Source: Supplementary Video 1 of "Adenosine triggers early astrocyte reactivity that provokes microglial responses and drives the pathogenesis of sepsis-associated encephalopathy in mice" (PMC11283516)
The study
The authors use peripheral lipopolysaccharide injection in mice as a sepsis model, and measure and manipulate adenosine signalling between blood and brain. Part of the work images extracellular adenosine in the living cortex.

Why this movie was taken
It is the saline condition for experiments in which adenosine is injected intraperitoneally during imaging. Astrocytes in the somatosensory cortex express the virally delivered sensor GRABAdo1.0 (pseudocolour, here dark blue to green, yellow and white with increasing intensity), which gets brighter when extracellular adenosine rises. Red is sulforhodamine 101 (SR101), a dye added to the injection to indicate entry of the injected solution into the cerebral blood flow. In vivo two-photon imaging through a cranial window, head-fixed mouse under isoflurane, single focal plane 60-80 µm deep. Injection followed about 88 s of baseline; printed labels mark baseline and "Saline & SR101 applied". The clock (min:s) runs from 00:00 to 10:55. One panel. The caption gives a 50 µm scale bar, but none is visible in the first and last frames.

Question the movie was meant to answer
How do the sensor signal and the SR101 signal each behave over time before and after injection of saline with SR101?

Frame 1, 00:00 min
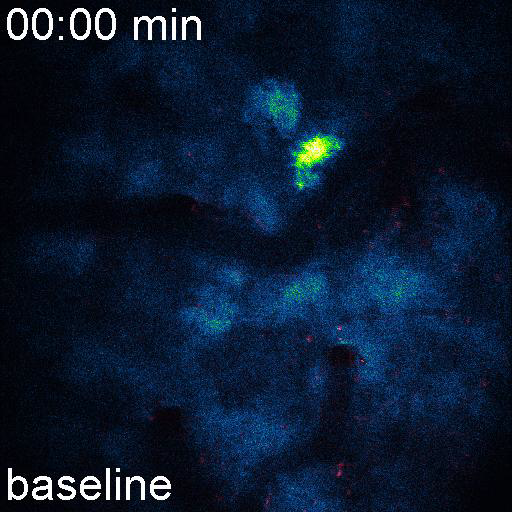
Cortical astrocytes are reporting adenosine in the narrow space around them. Their fine processes fill the tissue between neurons, and their endfeet wrap the vessels. GRABAdo1.0 sits on the astrocyte membrane, so it senses adenosine outside the cell. That adenosine normally comes from breakdown of released ATP or from efflux through nucleoside transporters, and it is cleared mainly by uptake and phosphorylation by adenosine kinase. The vessel wall and its transporters and enzymes limit exchange with blood. This control asks whether the injection itself, saline absorbed from the peritoneum, changes the brain signal, with SR101 showing when injected solution reaches the cerebral circulation.

At baseline, most of the astrocyte field gives a dim, patchy signal, probably from overlapping processes and somata, with several brighter patches and one intense patch. A single frame cannot separate local adenosine release from unequal sensor expression; a patch that fades would favour a transient release event. The dark branching band and the rounder dark profiles are probably vessels, which lack sensor and whose blood absorbs light. Their lumens show no SR101 filling, as expected before injection, so the sparse red specks, some beside vessels, are probably autofluorescence or detector noise rather than dye.

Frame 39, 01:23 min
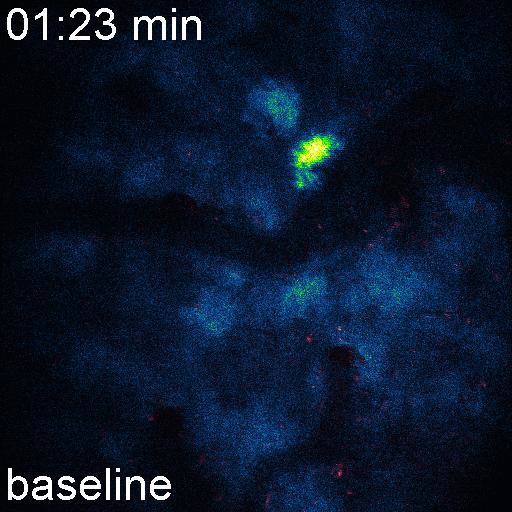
Extracellular adenosine around these astrocytes changes little through the baseline, although the GRABAdo1.0 signal is not perfectly level under isoflurane. The intense patch and its dimmer neighbours keep their places and outlines for 83 s, while the displayed signal slips by about 4% across nearly the whole astrocyte field. A slow loss shared by bright and dim patches is probably sensor bleaching, but a small fall in adenosine as the tissue settles would look the same. Either way the decline begins before any injection, so it belongs to the starting condition.

The persistence of the brightest patch argues against a brief release event. Strong sensor expression in one astrocyte is the likelier cause, though a sustained local adenosine source remains possible.

The vessel lumens stay dark, giving a pre-injection reference for SR101. Many red specks recur at the same sites, several beside vessels, so those are not detector noise as I suggested earlier; they are probably autofluorescent material, perhaps lipofuscin or perivascular macrophages.

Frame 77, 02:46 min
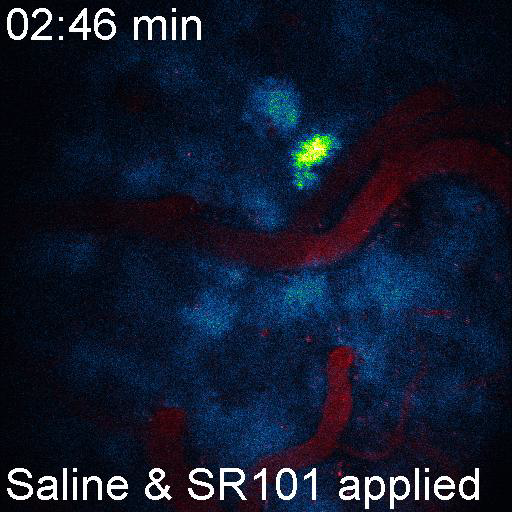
Injected solution is now entering the cortical circulation, while extracellular adenosine around the astrocytes shows no rise. SR101 is barely detectable in the vessels at 01:51, clear by 02:04, roughly 35 s after injection, and still climbing at 02:46. This gradual rise fits continuing absorption from the peritoneum into blood rather than a single bolus passing through. The large vessels and the smaller ones below brighten over the same period, and thin, probably capillary, branches become visible as plasma dye accumulates.

The dye outlines the lumens with no obvious spread into tissue, so the vessel walls are retaining most of it so far; slower leakage or astrocyte uptake of SR101 could still follow. The filling confirms the dark profiles as vessels and shows that the broad band contains adjacent channels.

The GRABAdo1.0 patches keep their places, and the field continues the slow decline that began before injection, reaching about 8% below its opening level. Its course does not turn upward when the injection is given or when the dye arrives, so neither has visibly raised adenosine yet.

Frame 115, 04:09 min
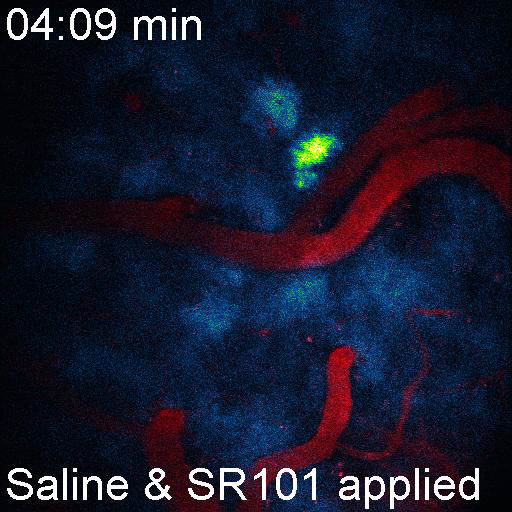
Plasma SR101 is still rising about 2.7 minutes after injection, so uptake from the peritoneum into blood continues to outpace dye loss from the circulation. The vessels brighten steadily without a peak or fall, which strengthens the case for continuing absorption over a single bolus. A thin, tortuous capillary branch near the lower vessel can now be followed almost continuously, and faint small profiles appear above the large vessel, as accumulating dye lifts narrow lumens above background.

Two limbs of the large vessel meet at an abrupt brightness step that persists throughout. Unequal dye arrival should have evened out by now, so differences in depth or overlap within the focal plane are more likely, though poorly mixed streams remain possible.

The vessel margins stay sharp and no astrocyte-shaped SR101 signal emerges, so there is still no visible leakage or uptake. GRABAdo1.0 patches hold their pattern without a rise, showing that extracellular adenosine remains near baseline even as more injected solution reaches cortical blood.

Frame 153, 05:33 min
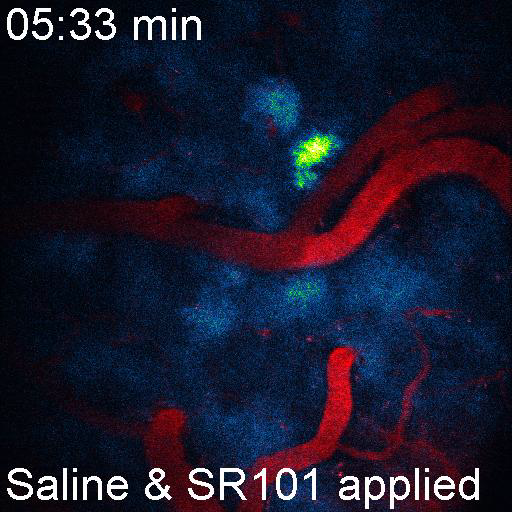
Cortical plasma is still gaining SR101 about four minutes after injection, so absorption from the peritoneum continues to exceed dye loss from blood. The large vessels brighten by roughly a third over this interval, at a slower rate than before, and more faint, thin segments, probably capillaries, emerge from the tissue above and below the large vessel. Both limbs at the brightness step brighten in proportion while the step stays put, which further favours depth or overlap over delayed dye delivery.

Extracellular adenosine does not follow the dye. The earlier slow decline of GRABAdo1.0 has nearly stopped, and the patches keep their positions and fluctuate without a shared rise. The brightest patch, whose core still has room to move toward white, dims slightly if anything, so it is not concealing an increase. Handling, the injected volume and circulating SR101 therefore cause no detectable adenosine surge here.

Vessel widths show no obvious change, so there is no sign of marked dilation. Sharp lumens stay clean-edged and no astrocytes take up visible SR101. A faint, diffuse SR101 haze is now apparent beside the branching vessels near the tortuous capillary, probably from dye-filled vessels above or below the focal plane; slight leakage is less likely but possible.

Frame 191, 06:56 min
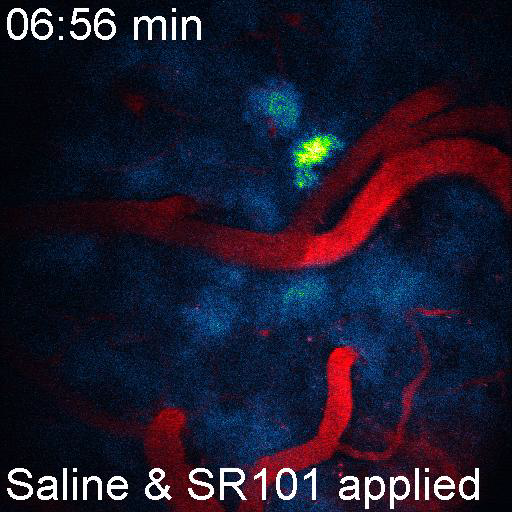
Peritoneal absorption is still adding SR101 to the blood more than five minutes after injection, raising plasma signal by about a fifth over this interval. The brighter limb of the large vessel and the lower vessels gain the most, and nothing has peaked or begun to fall. The brightest lumens are nearing the top of the display range, so the dimmer limb, which also rises, is the better guide.

Extracellular adenosine shows no delayed response to this sustained exposure, and the astrocyte field as a whole stays level. The GRABAdo1.0 patch just below the large vessel ends about a tenth dimmer, while the brightest patch holds. Such a local loss is better explained by slight focus drift than by a general fall in adenosine. The upper patch has a dim centre inside a brighter rim, as it has since baseline, so it is probably sensor-bearing membrane around an astrocyte soma.

Sharp-edged lumens keep their width and no astrocyte labelling appears. The faint SR101 haze beside the branching vessels strengthens as the plasma does, which fits out-of-focus vessels, although slight leakage cannot be excluded.

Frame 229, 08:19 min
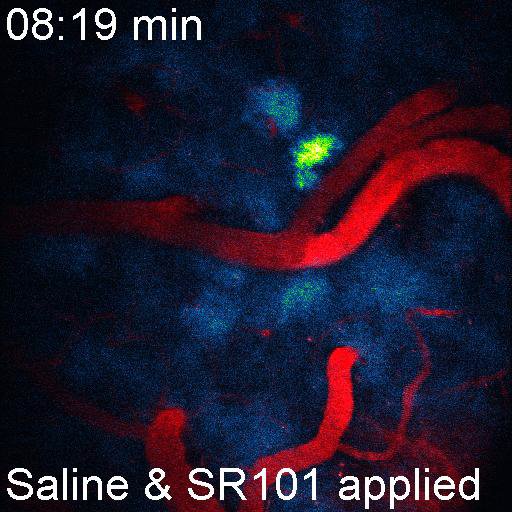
Plasma SR101 is still climbing nearly seven minutes after injection, so entry from the peritoneum continues to outpace loss from blood. The dimmer limb of the large vessel brightens by about a fifth, and several thin segments above and below it, probably capillaries, become more continuous. The rise is less than half as fast as just after dye arrival, but it has barely slowed since the previous interval, so absorption and loss are not yet in balance. The brightest lumens are close to the display limit and hide part of their gain.

Extracellular adenosine shows no rise. The GRABAdo1.0 patch just below the large vessel regains most of the signal it had lost by 06:56, so that dip was probably noise or slight focus movement rather than bleaching, as I had allowed. The upper patch keeps its dim centre and brighter rim. No rise is shared across the astrocyte field.

Vessel widths hold, and no astrocytes are labelled by SR101. The diffuse haze beside the branching vessels keeps brightening with the plasma.

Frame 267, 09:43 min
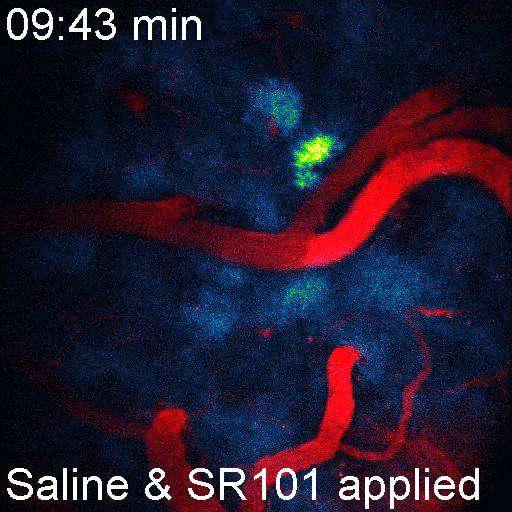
Plasma SR101 is still rising about eight minutes after injection, at nearly the same pace as in the interval before, so dye entry from the peritoneum continues to outpace loss from blood. Both the dimmer limb of the large vessel and the thin, probably capillary, segments gain a little over a tenth. The brighter limb changes little along its core because its display is almost saturated; its dimmer outer bend brightens clearly. The gain is similar in most lumens, which favours more dye in plasma over a shift of focus.

Extracellular adenosine shows no general rise. The GRABAdo1.0 patches, including the dimmer ones with room to brighten, hold their levels, even though injected solution has been in cortical blood for more than seven minutes. The patch just below the large vessel edges slightly above its baseline level, but its neighbours do not follow, so small tissue movement is a likelier cause than released adenosine. This flat signal cannot by itself show that the sensor would detect a rise; that depends on the adenosine-injection condition.

Sharp vessels keep their edges and width, and no astrocytes are labelled; only the haze beside the branching vessels lies outside clear lumens. In rats given a related sulforhodamine intravenously, dye stayed in vessels for the first 10 min and marked astrocytes by 40 min (PMC3324425), so absence here does not rule out later uptake.

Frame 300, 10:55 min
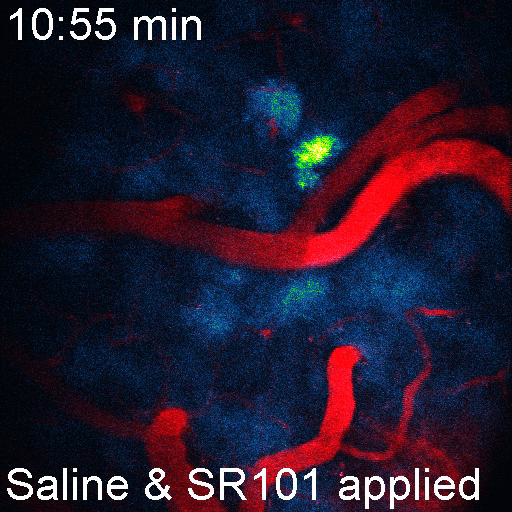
Plasma SR101 gains slightly more and then levels off at the end of the recording, about nine and a half minutes after injection. The dimmer limb, where the display has room to show a gain, rises by about 7% until roughly 10:16 and then holds for the last 40 s or so. Dye entry and loss may now be close to matched, but this level stretch is too short to establish a plateau.

The astrocytes still report no general rise in extracellular adenosine. The GRABAdo1.0 field ends about 7% below its baseline average, essentially where it has been since about 04:00. The patch just below the large vessel ends a few per cent above baseline without its neighbours, probably through small tissue movement. The brightest patch has lasted from baseline to the end, which favours strong local sensor expression over transient release.

Over the whole movie, SR101 appears within about 35 s of injection and keeps climbing for about eight minutes, while the sensor first declines slightly and then stays flat. Neither the injection nor dye arrival visibly raises adenosine. Sharp-edged vessels keep their margins without astrocyte labelling, and the faint haze beside the branching vessels is the only possible sign of dye outside lumens.

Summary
Cortical astrocytes carry GRABAdo1.0 on their membranes and report the balance between adenosine supply and clearance outside cells. The vessel wall separates this space from blood. From 00:00 to 01:23 the patches keep their places, the field signal slips by about 4%, and the vessel lumens lack dye. After intraperitoneal injection at about 01:28, absorbed SR101 is barely detectable in cortical vessels at 01:51 and clear by 02:04. Unsaturated lumens reach about 19% of their final brightness at 02:46, 42% at 04:09, 57% at 05:33, 82% at 08:19 and 92% at 09:43. The rate halves over the first four minutes, then stays nearly steady until 09:43. Lumens level off only in the last 40 s or so. The gradual filling of large vessels and then thin, probably capillary, branches fits continuing absorption.

Extracellular adenosine shows no matching rise. The sensor decline that began before injection slows and ends by about 04:00, leaving the field roughly 7% below its baseline average. Bleaching is the likeliest cause, though a small early fall in adenosine is possible. SR101 labels no recognisable astrocytes, and sharp-vessel margins hold without marked dilation.

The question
The sensor signal does not rise after injection: it declines slightly from the start, then stays flat, with no shared or delayed increase. SR101 is absent from the lumens beforehand (00:00, 01:23), appears within about 35 s of injection, and rises throughout (02:46 to 09:43) until a brief level stretch at the end, without falling. The movie answers the question clearly for direction and timing in this field. It answers only partly on size, because the brightest lumens reach the display limit and display brightness is not a calibrated concentration. In the companion adenosine recording (Supplementary Video 2), the same measurement of the astrocyte field rises by about 15% over baseline, starting around 05:00, well after dye arrival. A rise of that size would therefore have been seen here. Each recording shows one field, so the comparison needs replicates.

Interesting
One astrocyte patch stays far brighter than its neighbours throughout. Strong sensor expression is likely (moderate confidence), although sustained local adenosine is possible. An adenosine A2A receptor antagonist, which should block this A2A-based sensor, together with a co-expressed reference fluorophore, would separate the two.

An abrupt SR101 step persists where the limbs of the large vessel meet, with a nearly constant brightness ratio (about 1.7 to 1.9 from 02:46 to 06:56) as both sides fill. Overlapping vessels or different depths are likely (moderate confidence); distinct blood streams are less likely. A z-stack would resolve the anatomy, and line scans would show flow direction and speed.

Faint SR101 haze appears beside the branching vessels near the tortuous capillary by 05:33, later than the lumens, and strengthens to the end. Out-of-focus vessels that stay below the display floor until plasma dye is high enough fit this course; slight leakage or early uptake into tissue is possible (low confidence). A z-stack, longer imaging and a large dextran, which should stay in plasma, would test this.

